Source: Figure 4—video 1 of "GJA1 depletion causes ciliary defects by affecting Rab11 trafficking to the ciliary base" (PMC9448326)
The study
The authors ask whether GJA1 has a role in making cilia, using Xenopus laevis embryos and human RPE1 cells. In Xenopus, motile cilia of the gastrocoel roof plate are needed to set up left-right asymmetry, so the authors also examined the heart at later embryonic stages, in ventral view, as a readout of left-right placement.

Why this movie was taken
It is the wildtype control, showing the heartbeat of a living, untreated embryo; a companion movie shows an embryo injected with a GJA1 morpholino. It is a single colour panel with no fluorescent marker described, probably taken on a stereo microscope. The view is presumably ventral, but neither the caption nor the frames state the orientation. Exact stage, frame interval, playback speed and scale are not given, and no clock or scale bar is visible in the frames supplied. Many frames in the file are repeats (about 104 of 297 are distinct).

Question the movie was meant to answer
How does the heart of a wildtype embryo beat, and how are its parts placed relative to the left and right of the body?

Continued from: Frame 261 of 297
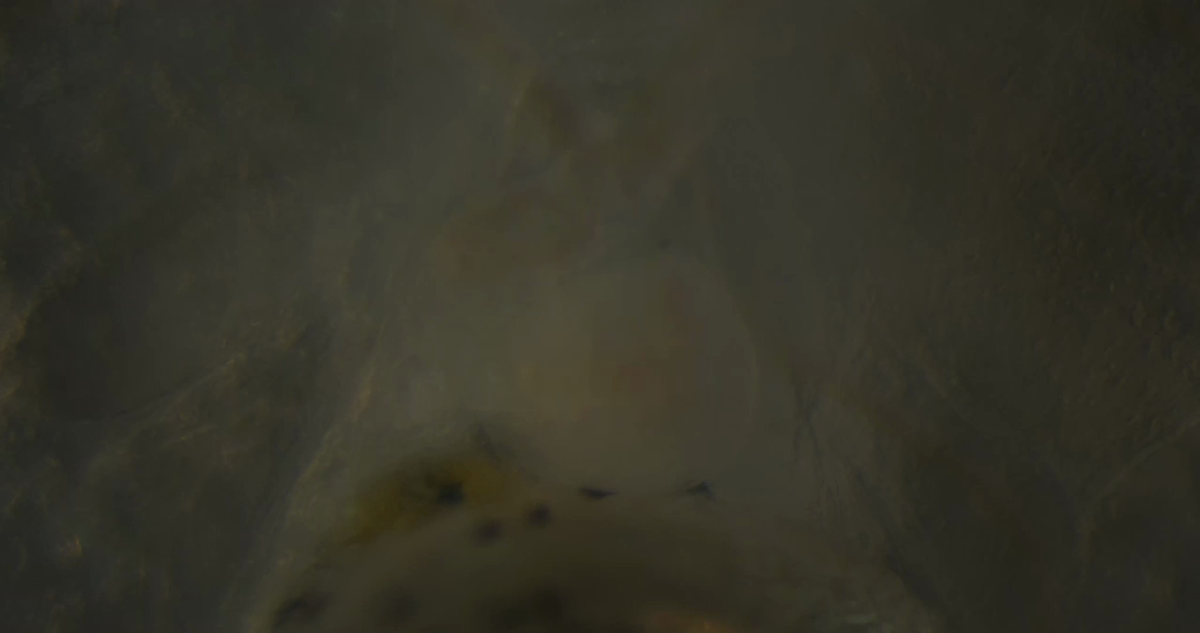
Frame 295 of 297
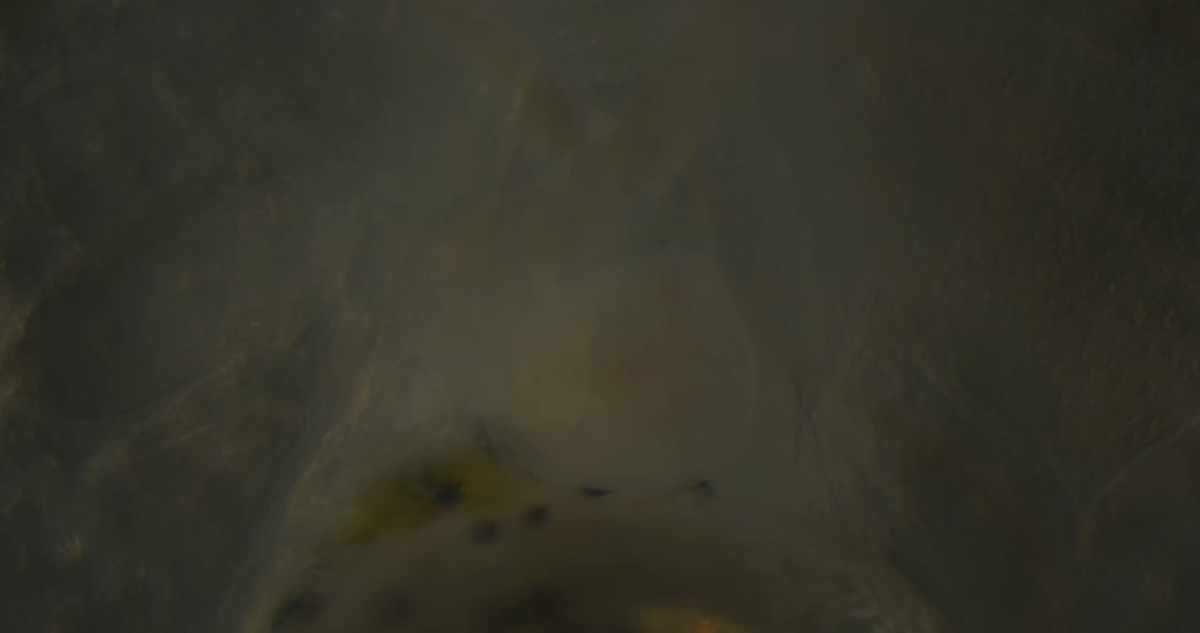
The heart ends the movie still beating in the established order, now late in the sac's emptying as blood regathers behind it. In the last beats, the sac's oval disappears while the transverse band becomes compact. The flank streak's head-facing tip then becomes distinct, and both fade as the sac refills from its head-facing, lateral edge. The heart mass's head-facing border still draws back as the sac fills and extends as it empties. This repeat supports band and streak belonging to one ventricular lumen ejecting into an outflow tract, though an atrium is not excluded.

The latest beat lasts about 15 file frames, but sparse distinct images could hide small irregularities, so the regular pacemaking inferred earlier is only approximate. No tint is seen to pass forward beyond the sac.

The sac stays on the gallbladder's side throughout. If the view is ventral, this wildtype embryo shows normal situs and a regular beat for comparison with the GJA1 morphant; the movie cannot itself show what GJA1 does.

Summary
The heart works as chambers in series: cardiomyocytes pass each depolarisation on through gap junctions (known from other work), so blood moves from one compartment to the next. Here haemoglobin tint alternates between two places. A sac at the heart's head-facing end, probably the outflow tract, distends by frame 6, empties by frame 9 and refills by frame 18. The main heart mass, probably including the ventricle, shows the reverse: a transverse band becomes compact as the sac drains, the flank streak becomes distinct by frame 12, and both fade as the sac refills. The mass's head-facing border draws back by about 3% of its length as the sac fills and extends as it empties, which looks like contraction and relaxation. The sac fills and drains from its lateral end toward the midline. This order recurs in nineteen fillings to the end of the movie, 15 to 19 file frames apart (about 16 on average). No missed beat or reversal was found, but only about five distinct images cover each beat. Throughout, the sac stays on the gallbladder's side and the streak opposite, as a looped heart would be arranged.

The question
The movie answers this partly. The heart beats repeatedly, with the head-facing sac and main heart mass filling out of phase (frames 6, 9, 12 and 18, and again in frames 72, 207 and 295). Real heart rate, contraction strength and conduction cannot be measured, because timing is unknown and muscle walls are not resolved. The sac lies on the gallbladder's side and the streak on the other (clearest in frames 207 and 12). If the view is ventral and the sac is the outflow tract, both sac and gallbladder are on the embryo's right, which is normal Xenopus situs (PMC6288790, PMC3149648). A mirrored image or a filling atrium would change that reading. The companion morphant movie also shows two blood-filled areas alternating, about every 15 file frames, but its playback speed and chamber identities are not given, so this movie by itself says nothing about what GJA1 does.

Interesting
Blood tint crosses the sac from its lateral end to the midline, with the two halves about a tenth of a cycle apart, and the midline end often still holds blood as the heart mass refills. An outflow tract squeezing or recoiling in sequence, and smoothing flow to the arches, could do this. I have moderate confidence, since tilting through focus could look similar and no tint is seen to continue forward. High-speed imaging of tracked blood cells with a myocardial calcium reporter would test it.

The heart mass never fully loses its tint. As its head-facing border draws back, the thin rim on the streak's flank moves slightly outward rather than inward. The ventricle may shorten along the body axis and retain blood, while atria filling behind it push the rim out, or the rim may be pericardium. The movements are fairly certain, the cause is not, and the filling sac may push the border. Light-sheet imaging of labelled myocardium and blood would give chamber volumes.

The gut's front edge slides slowly away from the head between about frames 165 and 240. The shift is largest opposite the gallbladder, where part of it later reverses. The heart mass follows by roughly half as much, and the gallbladder and branchial region move less. Gut motility or relaxing body wall are possible, as is tilt of the embryo. The shift is clear, but I have low confidence in a biological cause. Longer recordings of firmly mounted embryos, with and without muscle blockade, would test it.

